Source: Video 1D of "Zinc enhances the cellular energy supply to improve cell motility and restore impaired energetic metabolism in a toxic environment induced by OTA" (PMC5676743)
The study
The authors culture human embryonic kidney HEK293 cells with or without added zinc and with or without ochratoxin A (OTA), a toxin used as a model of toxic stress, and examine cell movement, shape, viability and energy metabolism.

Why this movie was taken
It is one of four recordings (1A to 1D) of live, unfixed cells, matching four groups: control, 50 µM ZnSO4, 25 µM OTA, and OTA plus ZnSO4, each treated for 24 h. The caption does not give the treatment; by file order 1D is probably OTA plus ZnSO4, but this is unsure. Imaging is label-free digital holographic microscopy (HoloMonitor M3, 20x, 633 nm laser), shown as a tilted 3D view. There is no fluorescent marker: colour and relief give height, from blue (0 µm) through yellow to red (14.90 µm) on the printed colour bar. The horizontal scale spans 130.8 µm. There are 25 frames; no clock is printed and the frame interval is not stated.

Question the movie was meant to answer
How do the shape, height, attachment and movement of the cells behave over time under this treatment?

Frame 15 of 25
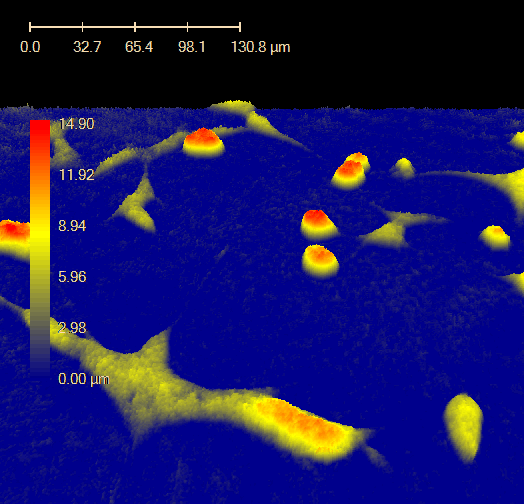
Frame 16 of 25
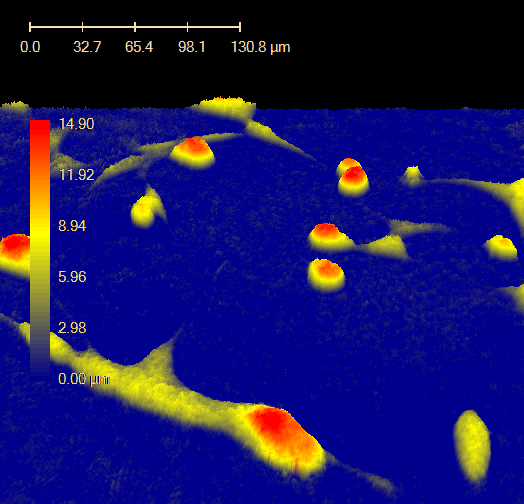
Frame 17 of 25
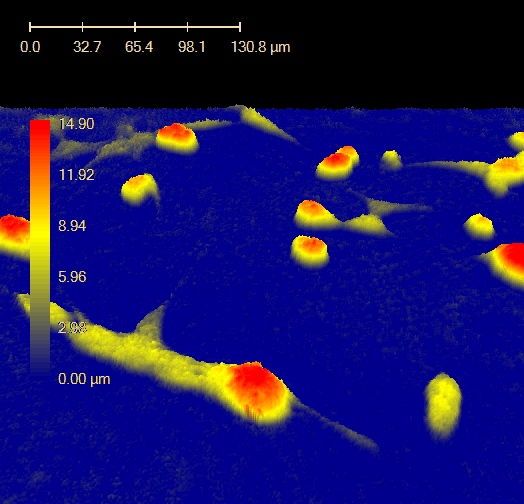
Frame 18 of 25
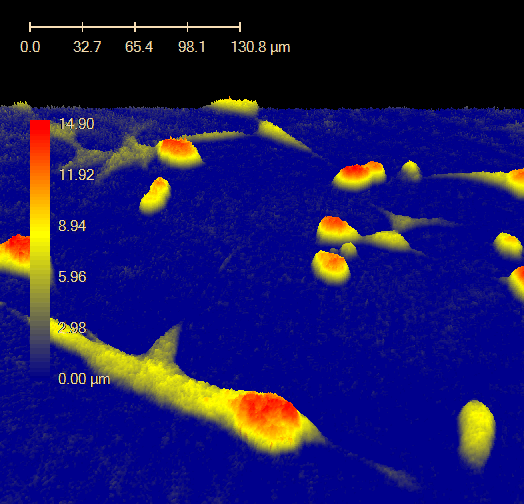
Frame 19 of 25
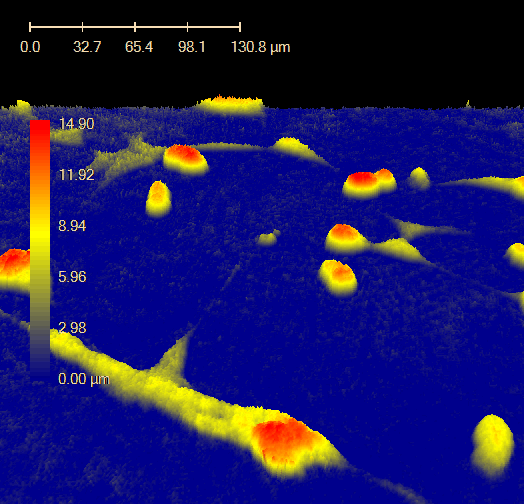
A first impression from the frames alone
A process tip advances while its cell contracts, then anchors and the body withdraws and returns along it. Seen: the process grows from a short wisp at frame 15. Its tip moves outward relative to the oval cell at frames 16-21, while the body is a tall contracted dome, then holds almost still to frame 25 as the body end withdraws (22) and re-advances (25). Known: retraction fibres normally form by body withdrawal with fixed tips. Inference: protrusion at the tip and contraction of the body are locally uncoupled, and the tether later serves as a respreading track. Caution: the reference oval cell is itself changing shape.

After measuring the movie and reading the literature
A trailing cell thread regrows over old ground
When one end of a stressed human kidney cell cluster pulled back, it left a thin thread whose far tip first stayed put, then crept about 12 µm outward over ground the cluster had recently covered and held there, while the thick end kept pulling back and pushing forward behind it.

Nothing here tests mechanism: there is no actin or adhesion marker and no cut, and the claim rests on one process in one cluster.

One end of a thick HEK293 cluster pulls back and leaves a thin thread. The first reader claimed that its tip advances while the cell contracts, then anchors, and that the body withdraws and returns along it. The stage shifts and the view is tilted, so raw pixels mislead. Fig. 1A of the paper shows the same cells from above at about frame 20, which settles the treatment (OTA plus zinc) and gave a micrometre calibration. Frames were registered on other cells.

The tip does advance. It is still at 67-69 µm in frames 14-16, reaches 80-81 µm by frames 21-22, holds to 24 and shortens to 76 at 25. Ground ahead is bare at frame 15 and filled by frame 20. A second calibration agrees. Of four readable processes in this movie only this one clearly advances; two hold and shorten, one is unclear. The first reader's refutation test is therefore not met.

The account needs narrowing. The thread is born as an ordinary retraction fibre: of about 27 µm lengthening in frames 15-17, about 22 is body withdrawal. Part of the later advance (frames 18-20) comes while the body end moves forward too, so 'uncoupled' is only partly right. The best sign of independence is one episode, frames 20-24: the body end retreats 12 µm while the tip holds. The body end then returns (30 to 42 µm), but stays on the thread's inner part. At frame 12 the thick body had covered the place the tip later reached, though that frame registers least well.

The best explanation is a retraction fibre whose tip re-protrudes inside the old footprint (about 70%, inference). The main rival is a fibre too thin to detect that fills with cytoplasm (about 20%); height maps cannot exclude it. Frames are probably 1 h apart (Fig. 1E, 1G), so collapse and regrowth between frames could be missed.

In 1C, probably OTA without zinc, one process tip also moved outward by about 20 µm as its cell rounded, then separated. That is a possible partial repeat, with a borrowed camera model, and gives no support for a zinc effect. 1A and 1B were only looked at by eye.

The paper does not discuss this; Fig. 2A shows unrelated stills. Respreading along retraction fibres (PMC7614879) is the nearest known result; slipping tips (PMC10165398) and footprint attraction (PMC8257581) are related. What is left as new is an outward-moving fibre tip in a non-dividing cluster.

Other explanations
1. Apparent motion from the reference cell or perspective (about 5%). For: the oval cell rounds up and controls drift up to 4 µm. Against: two calibrations and other-cell registration keep a 12 µm advance; other processes in the same frames do not advance.
2. A fibre too thin to detect was there all along and filled with cytoplasm (about 20%). For: the zone lay inside the old footprint, the distal part is a swelling, and height fills in gradually. Against: the front shifts at all four thresholds; no signal ahead at frame 15 (0.03, control maximum 0.06). Not excluded.
3. Passive retraction fibre only (about 3%). For: explains most early lengthening and the fixed tip at frames 14-16. Against: passive tips stay or slip inward.
4. A fragment or separate thin cell moving along the line (about 2%). For: the distal part looks nearly detached in Fig. 1A, and the similar process in 1C does separate. Against: a thin link is visible in most frames.

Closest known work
Nearest: PMC7614879 (passages read): daughter cells respread along retraction fibres into the mother's footprint. Same: fibre as guide back over old ground. Differs: mitosis; fibre tips tethered.
PMC10165398 (passages read): non-mitotic cells rounding after enzyme treatment leave retraction fibres whose adhesions slip; tips stay in mitosis. Differs: here the tip goes outward.
PMC8257581 (passages read): MDCK cells leave footprints and oscillate within visited ground. Differs: whole-cell motion on printed lines.
PMC10431708 (opening only) and PMC7463699 (opening only): deposited tracks as guides; holographic imaging of a stable cell rear.
LEFT AS NEW: a fibre tip that is first fixed and then advances outward in a non-dividing cluster. Not found in a limited search.

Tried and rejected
Automatic object matching gave bad shifts; replaced by dense registration. An optimiser start stuck at zero shift; fixed in a check. Gap-based tip detectors broke at the thin neck (and frame 18); replaced by last position above threshold, checked at four thresholds. Frame 19 discarded for the tip (image edge). Oval cell rejected as reference. Two other processes in this movie could not be tracked. In 1C frame 24 the ridge tracker jumped to another object and was discarded. An earlier by-eye judgement that 1C had no advancing tip was overturned by a check.

